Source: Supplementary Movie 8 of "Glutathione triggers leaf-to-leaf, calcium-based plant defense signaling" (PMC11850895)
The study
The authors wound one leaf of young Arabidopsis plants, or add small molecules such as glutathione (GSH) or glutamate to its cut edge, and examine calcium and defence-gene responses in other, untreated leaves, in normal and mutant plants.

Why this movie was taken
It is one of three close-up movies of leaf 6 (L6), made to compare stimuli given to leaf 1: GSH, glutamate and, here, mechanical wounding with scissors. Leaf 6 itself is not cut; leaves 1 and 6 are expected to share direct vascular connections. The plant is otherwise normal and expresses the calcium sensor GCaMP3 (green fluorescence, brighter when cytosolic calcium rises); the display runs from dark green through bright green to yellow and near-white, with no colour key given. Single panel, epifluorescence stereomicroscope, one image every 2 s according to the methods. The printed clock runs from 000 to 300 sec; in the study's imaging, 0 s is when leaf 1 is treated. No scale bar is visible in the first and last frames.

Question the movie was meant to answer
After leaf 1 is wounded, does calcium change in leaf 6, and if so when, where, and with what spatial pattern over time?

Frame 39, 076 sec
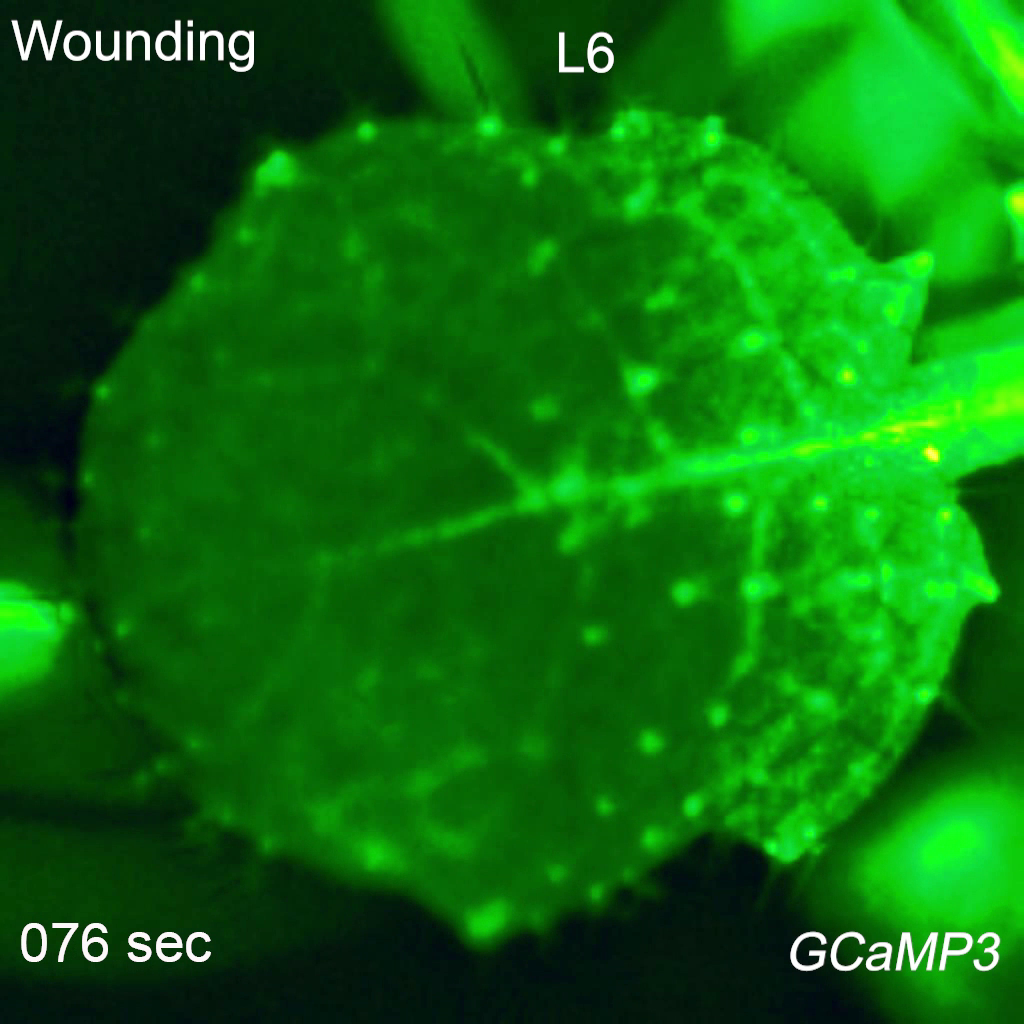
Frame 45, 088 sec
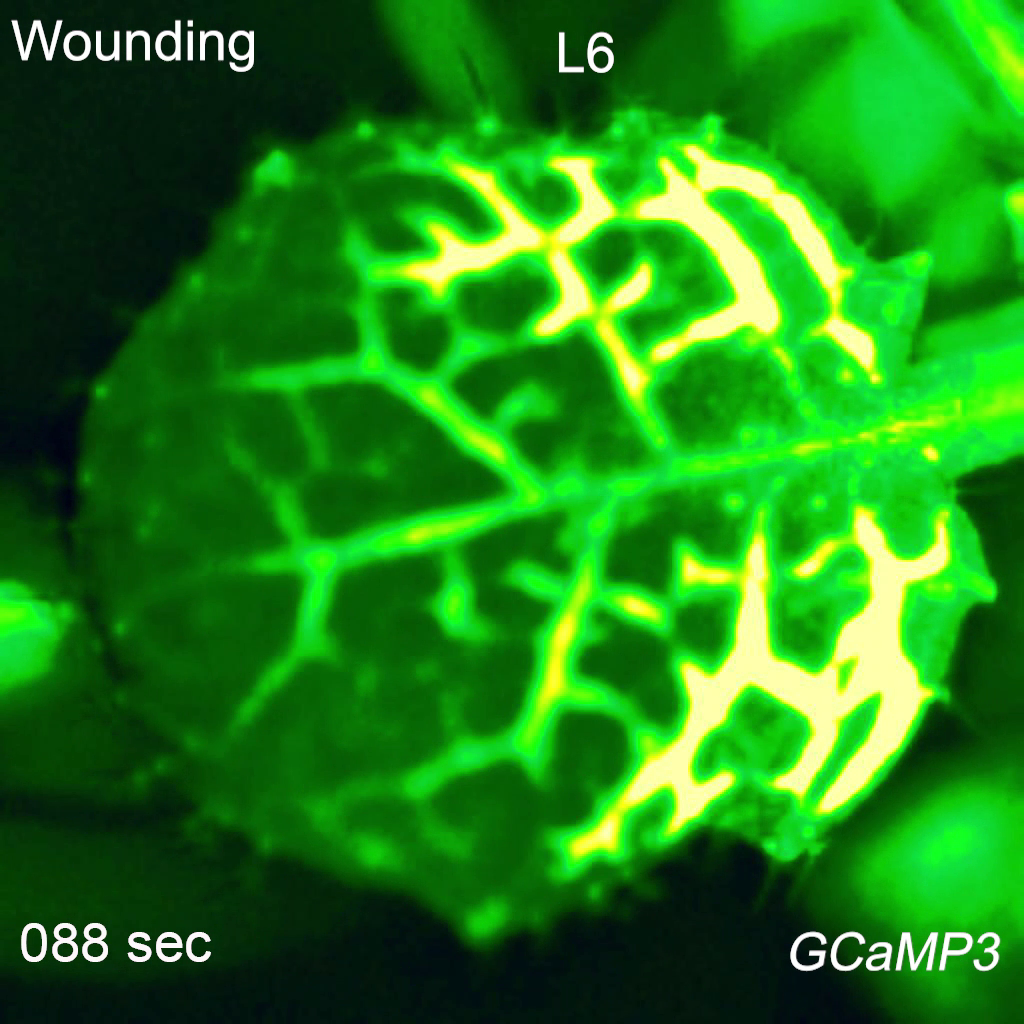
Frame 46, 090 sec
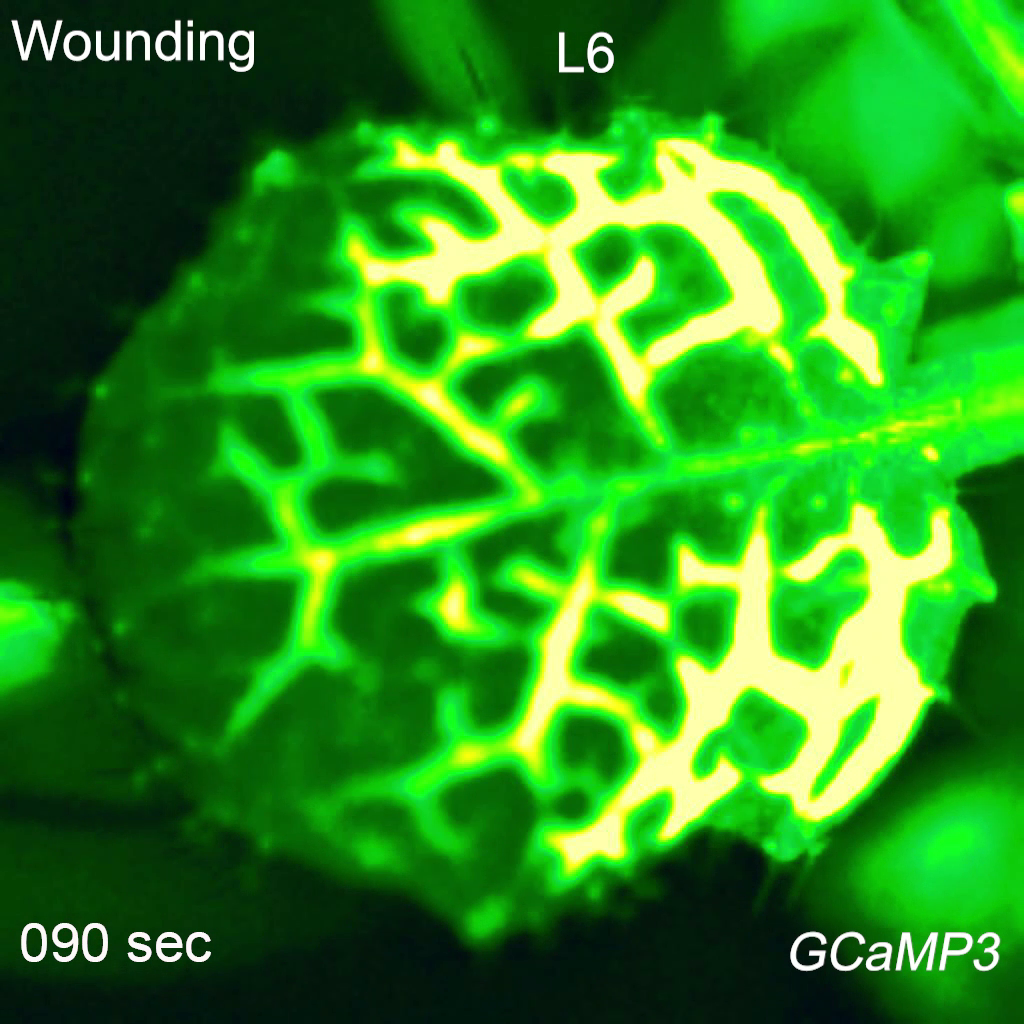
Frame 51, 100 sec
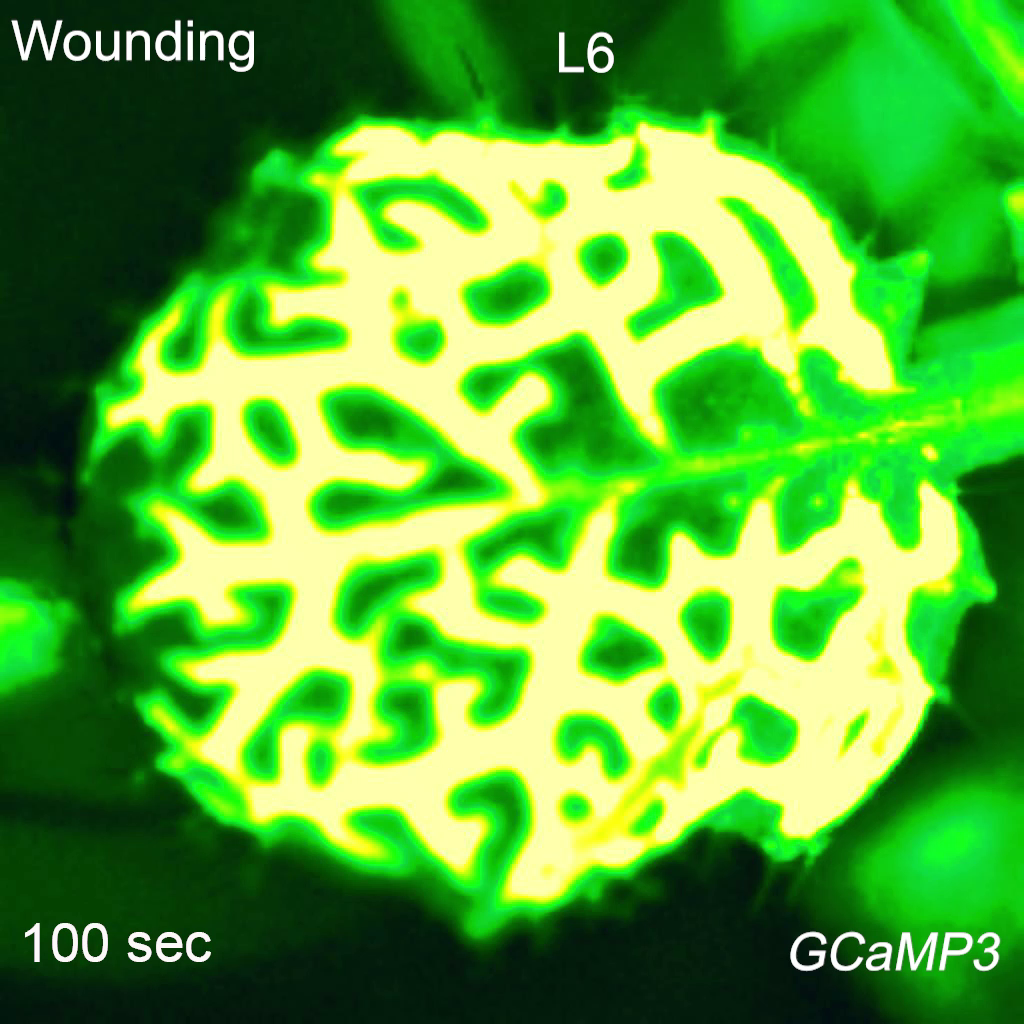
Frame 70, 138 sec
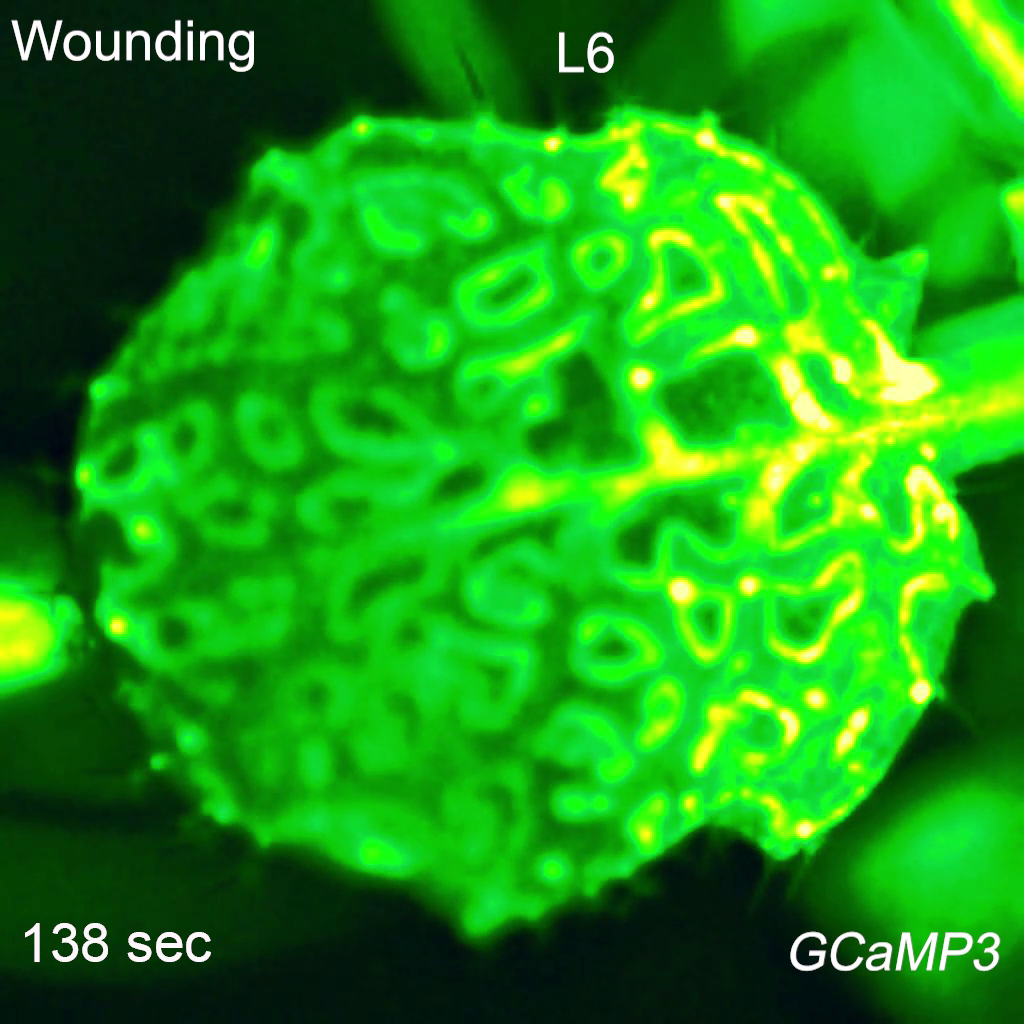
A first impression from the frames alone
Strong firing starts in outer basal vein loops and runs back toward a midvein that carried the earlier faint signal. Seen: a weak signal travels petiole, midvein, then lateral veins (64-84 s) without much amplification. From 78 s outer basal loops flare and saturate, and the strong signal reaches the inner ends of lateral veins only at 94-98 s. The distal network fires from veins already faintly lit. Inference: arrival and amplification are separable steps. Two messengers, separate vascular strands feeding the margin, or more excitable minor veins could explain the reversal. A deep midvein may hide some signal.

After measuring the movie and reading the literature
Wound signal spreads outward faintly, returns inward strongly
In one uncut leaf, a faint calcium rise travelled out along the side veins, and seconds later, in 4 of 6 traced veins (all near the leaf base), the strong rise began at the outer end and ran back toward the midvein.

The decisive test, unsaturated raw imaging, cannot be run from this file, and the one other wild-type wounding leaf repeats the full pattern in only 1 of 4 veins. Within those limits the observation holds.

After leaf 1 is cut, a faint rise appears on the leaf 6 midvein at 66 s (median 4 px from its axis) and moves outward in 6 of 6 traced lateral veins. The strong rise starts at 80 s, 217 px from the midvein. In 4 of 6 veins, all basal, half-maximum is reached first at the outer end (C: 84 then 88 s; B: 84 then 98 s). The two more distal veins are simultaneous. Twenty jittered paths per vein gave the same signs, and steepest-rise times agree in the four. Timing is good to about 2-4 s, since every fifth frame is repeated; vein A's lag is about one frame.

Other leaves, one each: with Glu, half-maximum is inward in 4 of 4 veins and 2 of 4 also have the faint outward phase. With GSH it is inward in 3 of 3. In pad2-1 it is outward in 4 of 4, but dim. In Supp. Movie 2 one vein shows the split, one is inward only and two are simultaneous; steepest-rise time supports it in 1 of 4.

The best reading is that arrival and amplification are separate steps: a carried messenger gives a small rise as it passes, and the large rise ignites first in outer basal loops. That is inference. Depth and clipping could produce the short lags; they fit poorly with vein B, and with inner ends leading at the low level. In the clipping test only B and C pass with margin, A and D tie, E and F go against. Why outer loops go first is untested. A two-messenger account is weakened, because Glu alone fires inward.

The source paper already states that wounding has both directions and draws them in Supp. Fig. 12. Figs 1, 2, 4 and Supp. Fig. 9 show sparse time points or whole-leaf curves that do not resolve order. What it does not say, in what I read, is that direction changes with signal level in one vein, or that the Glu leaf also fires inward. Bulk-flow work (PMC9586480) and cngc2/4 mutants (PMC12411437) already support separable arrival and spread. What remains is a modest refinement, seen clearly in one wounded leaf, to be tested on raw images of several leaves per stimulus with a xylem dye.

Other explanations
1. Depth and clipping exaggerate the inward order (about 25% as main cause). For: inner slopes are smaller, outer loops clip, lags in A, C, D are 2-4 s at half-maximum and A and D tie in the clipping test. Against: B lags 14 s; low-level order is the opposite. Needs unsaturated data, which cannot be had from this file.

2. Two messengers, Glu outward and GSH inward (about 10%). For: GSH inward 3 of 3; pad2-1 wounding outward 4 of 4. Against: Glu half-maximum is inward 4 of 4; pad2-1 is dim (vein maxima 73-243), and Fig. 1g-h shows pad2-1 leaf 6 is reduced, not absent, across n=16.

3. Separate petiole strands feed the margin (about 12%). For: GSH lights margins first with a silent midvein. Against: the faint outward rise along A-C is continuous from the midvein. Not testable without dyes.

4. Motion, touch or frame artefact (under 3%). The jerk precedes the veins; registration is then stable.

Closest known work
Nearest, PMC11850895 (source; passages, Figs 1, 2, 4, Supp. Figs 9, 12 opened): same movie, both directions reported. Left as new: only the order in time and level within one vein (4 of 6 veins here), and that the Glu leaf also fires strongly inward.

PMC9586480 (opened by keyword): bulk flow of amino acids in xylem drives vascular calcium waves, then slower local release. Same: carried messenger, separable local response. Differs: no inward run in the passages read.

PMC12411437 (opened by keyword): cngc2/4 keep the midrib response but lose spread from veins. Same: arrival separable from spread. Differs: width of spread, not direction along veins.

PMC12054841 (opened by keyword): no matching passage found.

PMC10828190, PMC9828246, PMC9872950: abstracts or openings only; no vein direction there.

All were keyword readings, and the 2018 Science study cited by the source was not opened, so an earlier report could be missed.

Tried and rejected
- Frame or drift artefact: rejected.
- All lateral veins reverse: rejected; E and F do not.
- Special to wounding: rejected; Glu shows it in 2 of 4 veins.
- Needs GSH: not concluded; pad2-1 lacks it in 4 of 4 veins but is dim and one plant.
- Steepest-rise time as support in Supp. Movie 2: fails in 3 of 4 veins.
- Clipping bound: holds with margin only for B and C; A and D tie, E and F go against.
- GSH vein A: its 5% and 10% times are outward (92/100, 98/104) but jittered paths give inward in 17 of 20, so its low-level order is unreliable.
- First pixels in pad2-1: mixed midvein and margin (IQR 5-195 px); not used.
- Eight literature searches in all gave no direct match for a same-vein reversal.

